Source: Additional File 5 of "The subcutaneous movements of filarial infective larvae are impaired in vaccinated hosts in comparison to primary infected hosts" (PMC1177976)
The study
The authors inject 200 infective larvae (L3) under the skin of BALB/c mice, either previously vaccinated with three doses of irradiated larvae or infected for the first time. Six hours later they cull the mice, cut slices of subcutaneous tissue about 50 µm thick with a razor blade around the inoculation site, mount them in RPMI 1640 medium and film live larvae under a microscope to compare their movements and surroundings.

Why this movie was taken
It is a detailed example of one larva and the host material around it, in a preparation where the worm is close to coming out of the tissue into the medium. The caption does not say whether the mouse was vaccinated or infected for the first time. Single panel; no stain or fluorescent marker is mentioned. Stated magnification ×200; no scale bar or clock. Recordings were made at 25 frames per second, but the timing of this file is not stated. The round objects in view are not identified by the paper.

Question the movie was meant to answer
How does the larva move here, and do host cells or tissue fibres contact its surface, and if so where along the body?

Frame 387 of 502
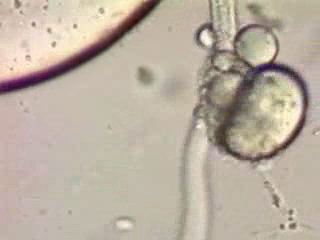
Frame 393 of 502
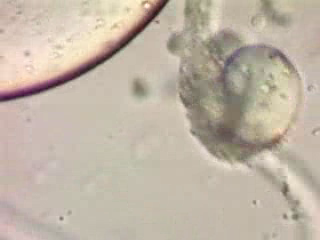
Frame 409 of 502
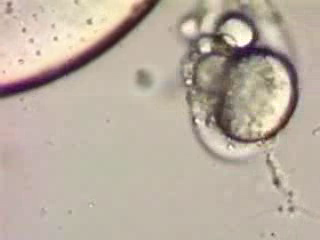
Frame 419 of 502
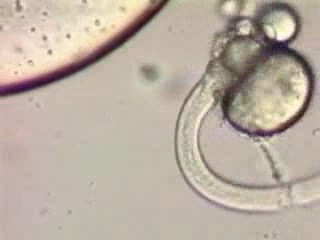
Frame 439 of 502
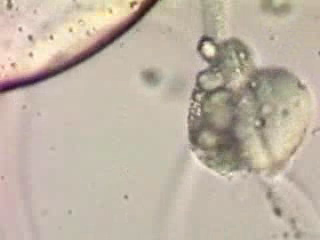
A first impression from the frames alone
The larva may be threaded through a torn-off fragment of fat tissue, not coated by adhering material. Seen: large and small spheres, fine granules and a fibre-like strand stay together as one unit about three body widths long. The unit rocks and rolls with the worm, and the cuticle is smooth just beyond it (419, 467, 501). Inference: such a coherent mix could be a scrap of subcutaneous fat with its matrix that the worm was tunnelling through when the slice was cut. That would be mechanical encirclement, a different state from immune adhesion or a sticky cuticle. It matters because the study asks whether host material on the worm is a response to it. The movie doesn't separate the two, since no clear sliding through the mass is seen.

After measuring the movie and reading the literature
Fat-like clump on an escaping worm stays unexplained
A young parasitic worm carries a clump of fat-like drops and fine grains that moves as one piece, but this unstained film cannot show whether it is torn fat the worm runs through, material stuck to one side, or an early immune clump as the authors say.

What cannot be tested comes first. Nothing is stained, no mark inside the worm can be followed, and so sliding of the worm through the lump was not measurable. A size test meant to separate fat granules from cells was undecided. The central question, threaded or stuck, stays open.

The lump itself is real. One larva, almost free of a slice of mouse skin, carries a large sphere, a medium sphere, smaller spheres, fine granules and a beaded strand to the last frame; sphere and granules are recognisable in 16 of 16 evenly spaced frames. The two main spheres stay 66.7 +/- 8.5 px apart in projection in the 23 of 31 frames that could be measured, while the lump moves more than the background. It is longer than first stated: about four body widths of granules, five to six with the spheres. The strand is not simply carried along. Its far end moves about half as much as the sphere, as an elastic tether would.

What is it made of? Smooth refractile spheres dominate by area, similar free drops surround this larva and the one in File 2, and the authors draw adipose cells in such slices, which they cut with a razor blade. That favours fat debris with fibre. Against this, the finer parts of the lump have the same measured sizes as the cell-filled tissue of File 2, and one pale granular body at frames 500-502 could be a cell. Leucocytes may well be present.

Does the worm run through it? Material lies clearly on both edges of the worm in 3 of 16 frames. In 6 the worm can be traced but a second side is not clear, and in 7 its course is hidden; at 414 part of the outer edge is smooth. Partial encirclement is possible and threading is not shown.

A cuticle that gathers loose drops is less likely: in File 2 neither of two tracked drops beside a sweeping larva was captured, though that is another animal. None of the four other movies shows such a collar.

The paper already reports this structure and its holding role, as 'granulomatous formations' with cells and fibrous structures, near the head and around the last third. Left over is a caution: fat debris may form much of what is called granuloma in this one larva. It does not touch the paper's motility comparison.

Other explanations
1. Early immune granuloma, mainly cells and fibres (authors' reading), about 0.3. For: their live observation; collar blob sizes match the cell-filled tissue of File 2; pale granular body at 500-502. Against: large smooth spheres make up most of the area. Overlaps with a mixed mass.
2. Sticky cuticle that collected loose drops, about 0.15. For: free drops are plentiful and some line a thread by the head. Against: in File 2 neither of 2 tracked drops beside the sweeping larva was captured, and they kept to 4-8 px SD relative to a distant drop, template error included; the patch is local and tethered. Different animal, so a weak control.
3. Projection or focus coincidence, about 0.05. Against: persistence over about 138 frames and joint rolling.
Across the material readings, attachment on one flank with no tunnel is not excluded: 6 of 16 frames show no clear second side and 414 has a smooth outer edge.

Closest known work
Nearest: PMC1177976, the source (opened). Same larva, same mass, same mechanical holding role; it says granuloma with cells and fibres. Left as new: only the suggestion that fat debris forms much of it, which is not proven.
PMC6603047 (opened at passages): live imaging of the same species in ear dermis; matrix damage at lymphatic entry; no carried fat scrap in the passages read.
PMC6224185 (opened at passages): free lipid drops in fat-cell suspensions can be mistaken for fat cells; same caution for the spheres, no worms.
PMC8406770 (opened at passages): neutrophils and eosinophils trap and kill Strongyloides ratti larvae at the infection site; supports the immune rival as a process.

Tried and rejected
Whole-sphere template matching lost lock with focus and roll; replaced by ring fits and several reference templates. Collar-to-tip length as a sliding measure: tip and exit rarely visible together. Upper bead as a worm mark: seems part of the mass. My first claim that most granules are smaller than cells was by eye; blob sizing did not support it and it is withdrawn. My first claim of two-sided granules as the general state was narrowed to 3 of 16 frames. Splice: no duplicate frames; the largest changes, around 363-378, are the stage move. Searches for filarial larvae carrying fat found nothing closer.

